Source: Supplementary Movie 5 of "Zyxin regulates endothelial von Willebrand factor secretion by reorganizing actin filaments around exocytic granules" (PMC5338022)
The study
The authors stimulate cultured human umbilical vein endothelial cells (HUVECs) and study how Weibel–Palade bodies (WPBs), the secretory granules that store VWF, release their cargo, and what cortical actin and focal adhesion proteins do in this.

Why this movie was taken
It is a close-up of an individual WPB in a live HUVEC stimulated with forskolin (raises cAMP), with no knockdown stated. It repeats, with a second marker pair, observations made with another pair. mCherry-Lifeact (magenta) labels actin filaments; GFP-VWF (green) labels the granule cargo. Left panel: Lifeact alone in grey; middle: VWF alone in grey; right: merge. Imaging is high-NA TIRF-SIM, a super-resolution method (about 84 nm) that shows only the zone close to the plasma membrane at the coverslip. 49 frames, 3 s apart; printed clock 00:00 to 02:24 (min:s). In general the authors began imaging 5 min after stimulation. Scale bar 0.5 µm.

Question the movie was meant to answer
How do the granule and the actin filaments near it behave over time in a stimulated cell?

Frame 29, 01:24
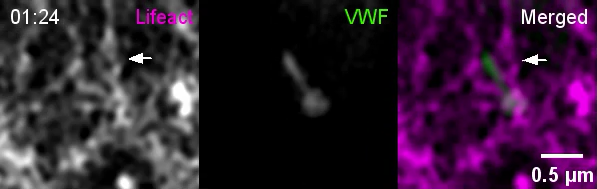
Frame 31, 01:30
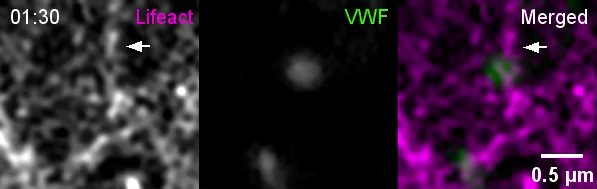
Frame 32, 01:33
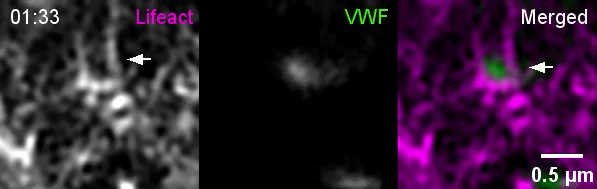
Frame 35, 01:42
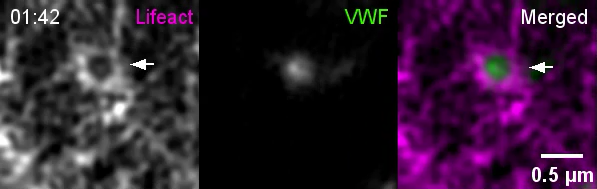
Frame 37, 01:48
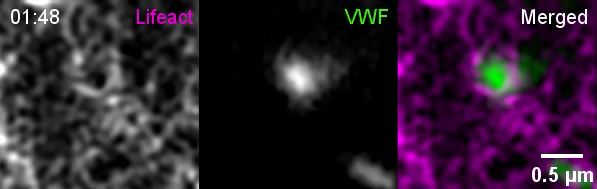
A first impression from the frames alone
VWF loses its rod shape about 18 s before bulk release, without the large early brightening expected of a freely open pore. Seen: the rod becomes a round body at 01:30, its peak rises by little more than half by 01:36, plateaus to 01:45, then the signal more than doubles at 01:48 and spreads. Established: the WPB lumen is acidic, GFP is partly quenched by acid, and WPBs usually round within a fraction of a second of pore opening. Inference: the steps look separated. Either a narrow or flickering pore holds a gelled cargo, or VWF tubules disorder before full fusion, so that actin would be recruited to a granule that has changed shape but is not freely open. My notes favour early fusion; pre-fusion rounding deserves equal testing.

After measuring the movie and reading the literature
Some granules round up, then hold their cargo
A rod-shaped clotting-protein granule became a sphere and held its cargo for about 18 s before a sudden burst; 4 of 6 granules followed from rod to burst waited 15 to 69 s, but 2 of 6, in the same cell, burst within one 3 s frame, and the authors' own figures already show the slow sequence.

The cause is untested: nothing in these movies reports pH or pore opening. The sequence itself is real. The followed granule is a rod until 01:27, round at 01:30, and bursts at 01:48. Its summed VWF signal goes 52, 65, 88, 103 thousand, stays flat for 9 s, then jumps to 279 and on to 723. The round body is too wide to be a rod on end. The rise on rounding starts from a dip and only restores the rod's own earlier level.

The wait is common but not general. Of six rods followed from rod to burst, four waited (15, 18, 63 and 69 s) and two burst 3 s after rounding. The two fast ones lie in the same cell as the followed granule. Movie 4 also shows the main event again, which I did not count twice. Rounding brought no brightening in 4 of 5 VWF rods, including both fast ones, so a dim sphere does not prove a closed pore.

In that one cell, the two slow granules gained actin signal around them after rounding and the two fast ones did not. One of the two gains is large against random positions; the other doubles its own baseline but stays within the random range. One fast granule is partly covered by the label. Two against two cannot show cause, and the fast bursts came earlier in the recording, when earlier work finds fewer rings.

My best guess is a narrow first opening that lets the rod collapse while the VWF gel is held, then widening and expulsion. Known work supports such spheres. In Movie 1 much of the large P-selectin marker is still present at the burst, though it had dimmed before, and other panels show it fading with no burst. The authors' reading, retraction away from the imaged zone by the actin coat, has direct support in their Supplementary Fig. 5 and explains much of the same evidence. Rounding with no pore is less likely but open.

The paper already shows the slow sequence in Supplementary Figs 3a, 4 and 5 and states that the signal falls once granules are spherical, followed by expulsion. Against PMC4169479, the nearest known work, what is left is small: a within-cell contrast between two slow, coated granules and two fast, uncoated ones, which needs counting over many cells with a pore marker.

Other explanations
(1) Pore opens at rounding; the granule then retracts from the thin TIRF zone, and the burst is its return and expulsion (the authors' view). About 30%. For: Supplementary Fig. 5b shows the granule edge moving away from the membrane (about 35% to 88%) after time 0 and returning by about 45 s; both colours fall together in Movie 1; a coat-driven retraction also predicts slow bursts only in coated granules. Against: signal rises, not falls, in the main movie's wait; PSL-lum still plentiful at Movie 1's burst.
(2) Rounding with no pore (tubules disorder first). About 12%. For: NH4Cl rounds WPBs without fusion (PMC4169479); no GFP/mCherry rise at rounding; Movie 7 sphere is stable. Against: needs alkalinisation without a pore; rings follow rounding; VWF signal appears outside the body at 01:33.
(3) End-on rod, tracking or splice error. About 3%: diameter too large, event seen in two movies.
(4) Display scaling. It can distort sizes of steps, not the order; plateau is unsaturated, burst peak is near clipping.

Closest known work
Nearest: PMC4169479 (opened): transient fusion turns rods into spheres that keep immobile VWF-EGFP; NH4Cl gives similar spheres. Differs: no later burst timed, no actin.
PMC3843139 (opened): about 75% of WPB fusions begin with a narrow pore; rare restricted-pore spheres keep proregion-EGFP. Differs: millisecond scale.
PMC5558267 (opened): after PMA, mCherry-PSL-lum is lost at fusion with a transient GFP-VWF rise, then VWF leaves gradually. Differs: Movie 1 keeps much PSL-lum to the burst.
PMC6166140 (opened): actin ring boosts VWF release; ring recruitment grows with time after stimulation, early fusions use it less. Same direction as Movie 4, where the fast uncoated bursts come first. Differs: compared by agonist and inhibitor.
PMC8794916 and PMC9167223, opened: collapse to a round spot as fusion sign; tip-first fusion; actin rings. Lingering-kiss (2008) and actomyosin (2011) papers seen only as cited.
Left as new: only the within-cell contrast, 2 slow coated against 2 fast uncoated granules.

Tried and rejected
My first draft said no rod burst without a clear rounded wait; two early releases in Movie 4 had not been traced. Tracing them overturned it: both burst one frame after rounding. Also dropped: 'PSL-lum is lost only after the burst' (it dims 85% earlier); counting Movie 4's upper event as a replicate; reading the two-fold rise after 01:27 as dequenching; the right-hand VWF patch as proof of an open pore; VWF/PSL ratio as a pH meter (dim pixels clipped to zero). Movie 4's frozen frames 41-60 were removed from timing. The automatic scale-bar reading was unreliable, so sizes are in pixels. One search for the 2011 actomyosin paper failed.

